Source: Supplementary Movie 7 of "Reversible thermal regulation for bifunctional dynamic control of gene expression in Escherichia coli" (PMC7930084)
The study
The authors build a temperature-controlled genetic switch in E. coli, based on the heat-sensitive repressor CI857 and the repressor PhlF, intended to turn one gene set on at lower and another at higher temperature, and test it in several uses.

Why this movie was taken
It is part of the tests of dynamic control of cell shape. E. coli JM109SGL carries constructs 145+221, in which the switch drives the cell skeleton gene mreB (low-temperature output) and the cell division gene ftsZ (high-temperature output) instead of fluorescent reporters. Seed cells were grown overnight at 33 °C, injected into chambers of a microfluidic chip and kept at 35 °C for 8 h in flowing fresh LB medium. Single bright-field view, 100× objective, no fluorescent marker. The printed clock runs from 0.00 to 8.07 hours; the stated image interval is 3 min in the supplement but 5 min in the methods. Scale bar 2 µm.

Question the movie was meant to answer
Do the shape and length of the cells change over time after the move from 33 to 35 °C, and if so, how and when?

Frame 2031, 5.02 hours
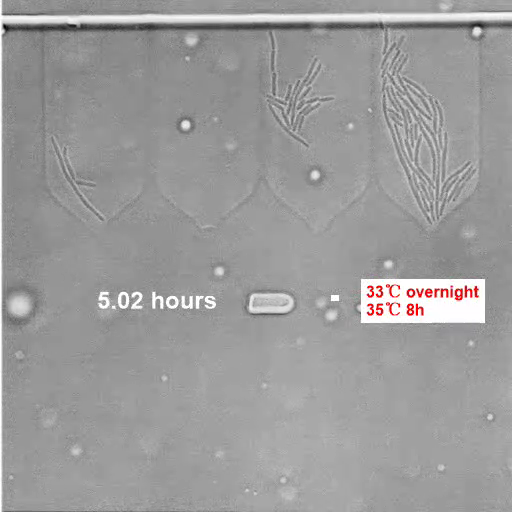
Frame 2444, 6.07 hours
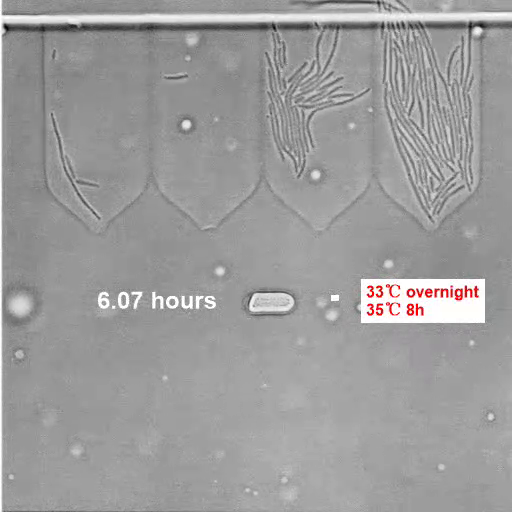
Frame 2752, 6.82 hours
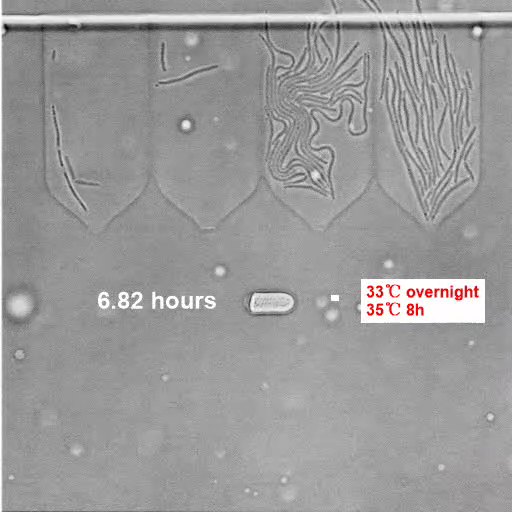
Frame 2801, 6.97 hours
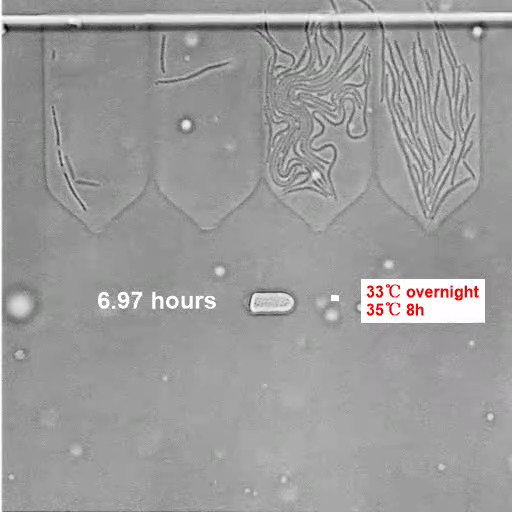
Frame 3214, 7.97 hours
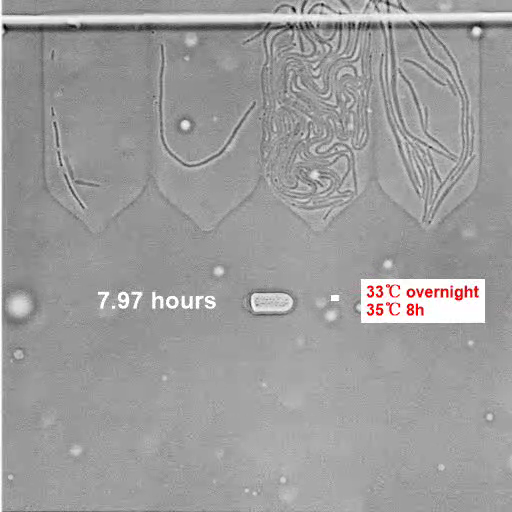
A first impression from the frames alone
Filamentation is much stronger in one chamber's lineage than in its neighbour's. Seen: by about 6.5 to 7 h the third chamber holds mostly smooth, folded filaments. The adjacent fourth chamber, with the same clock, temperature and medium channel, still shows many straight, slender rods with visible gaps, plus some long cells. The third chamber's founder was also the shortest at the start, about 1.4 µm. Inference: a state carried by the founder, such as plasmid dose, a switch mutation or an inherited FtsZ/MreB ratio, may set when the lineage escapes division. A uniform response to 35 °C would not predict this. Caveats: there is effectively one lineage per state, immigrant cells reached the third chamber, and cells left the fourth.

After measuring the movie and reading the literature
Neighbouring bacterial colonies fold differently; length difference unproven
In one movie, bacteria in one chamber become a folded mass while those next door stay straight and leave through the open end, but tracing did not show that the folded ones divide less, and crowding and newcomers in the folded chamber mean a real difference could be hidden.

What could not be tested comes first. Nobody tracked lineages, stained septa or measured plasmids or proteins. Chamber 3 began with one founder and chamber 4 with two, immigrants entered chamber 3 at about 5 h, and my attempt to separate them from founder descendants failed. The founder hypothesis therefore stays open.

What is seen is a difference in folding. From about 6.4 h chamber 3 becomes a folded mass while chamber 4 stays straight. Bending rises to 0.116 rad/um in chamber 3 and stays below 0.05 in chamber 4 in all 12 frames measured.

What is not shown is that chamber 3 filaments much more. The interval for the ratio of median lengths includes 1 in 12 of 12 frames, and chamber explains at most 4.8% of length variance. Chamber 4 also holds long cells by 8 h. But this null is weak. Chamber 3 had the higher median in 7 of 9 earlier frames, it had fewer visible ends by eye at 6.4 h, its crowded core is fragmented by the tracer from about frame 2341, and short immigrant descendants may dilute it. In 6 of 8 later frames chamber 4 measured significantly longer, which I attribute to that fragmentation. Segments were not checked against a hand count.

The account I favour, at even odds, is that cells in both chambers lengthen with wide spread, and that packing and outflow make the colonies look different. One chamber 3 filament grew from 21 to about 50 um in half an hour, possibly including a join, and bent. Traced length in chamber 4 levelled off while strands crossed the mouth. That confinement causes bending is inferred.

Evidence for founder or local differences is also real. Chamber 3 grew more slowly before 5 h and its founder divided later. Chamber 1 nearly stopped after 5 h, while immigrants in chamber 2 made one very long filament. Movie 6 shows similar unevenness by eye, Movie 8 no long filaments. The 1.4 um founder length was not reproduced.

The source paper's Fig. 4d pools lengths to 5 h, with a wide spread, and shows what looks like chamber 4; it does not compare chambers. The nearest paper opened, PMC6133276, reports heterogeneous filamentation after FtsZ knock-down in traps. What remains new is one pair of chambers in one movie, so interest is low until many founders are followed.

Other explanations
(1) Founder-carried state (plasmid dose, mutation, inherited FtsZ/MreB). FOR: slower early growth and later first division in C3 (its founder undivided at frame 919 when both C4 founders looked divided); C1 nearly stops growing after 5 h while immigrants in C2 form one very long filament; Movie 6 chamber 2 has much longer filaments than its neighbours. AGAINST: pooled lengths not separable in 12 of 12 frames, though immigrants may mask it; long and short cells coexist in both chambers. Probability 0.3.
(2) Outflow or residence time changing which C4 cells remain. FOR: strands cross the mouth, C4 empties late. AGAINST: does not explain bending in C3. 0.1 as sole cause.
(3) Local crowding, adhesion, medium or temperature. FOR: C1 arrest and the sparsely filled chambers with very long filaments. AGAINST: neighbours share a channel; nothing measured. 0.1.
Tracing bias is not a separate cause but could make (1) look like the leading account.

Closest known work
Nearest, opened in passages: PMC6133276, FtsZ knock-down by CRISPRi in microfluidic traps gives filaments with marked heterogeneity, some cells still dividing, broadening lengths. Same: mixed dividing and filamentous cells. Differs: knock-down rather than a thermal switch raising ftsZ; no founder-by-chamber comparison in the passages read. Left as new: only the side-by-side folded and straight chambers under this switch, in 1 movie.
PMC4985164 (opened in passages): rare filamentous and dormant cells in microfluidic expression studies.
PMC7932692 (opened in passages): cell size and cycle time remembered for about 10 generations, and micro-niche differences between traps; no filamentation in the passages read.
PMC6533293 (opened in passages): growing B. subtilis chains buckle under friction.
PMC6274349 (search result only): filamentous E. coli adhesion in channels; not opened.

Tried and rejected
Ridge threshold 2.2 traced halos. Unsplit segments joined C4 cells end to end, giving 38 um 'cells' at 4.1 h. Fixed peak splitting over-cut single cells at 5 h; a cut at 50% of local contrast was kept, without a hand-count check. Founder lengths failed for C3 before frame 811. Splitting immigrant from founder descendants by position failed. Late medians with C4 longer (6 of 8 frames p<0.05) were not used.
Withdrawn from my first draft: that the two chambers 'elongate alike', that all lengths were resolvable to 6.2 h, and that the first reader's refuting condition was met; that condition needs many chambers and I have 2.

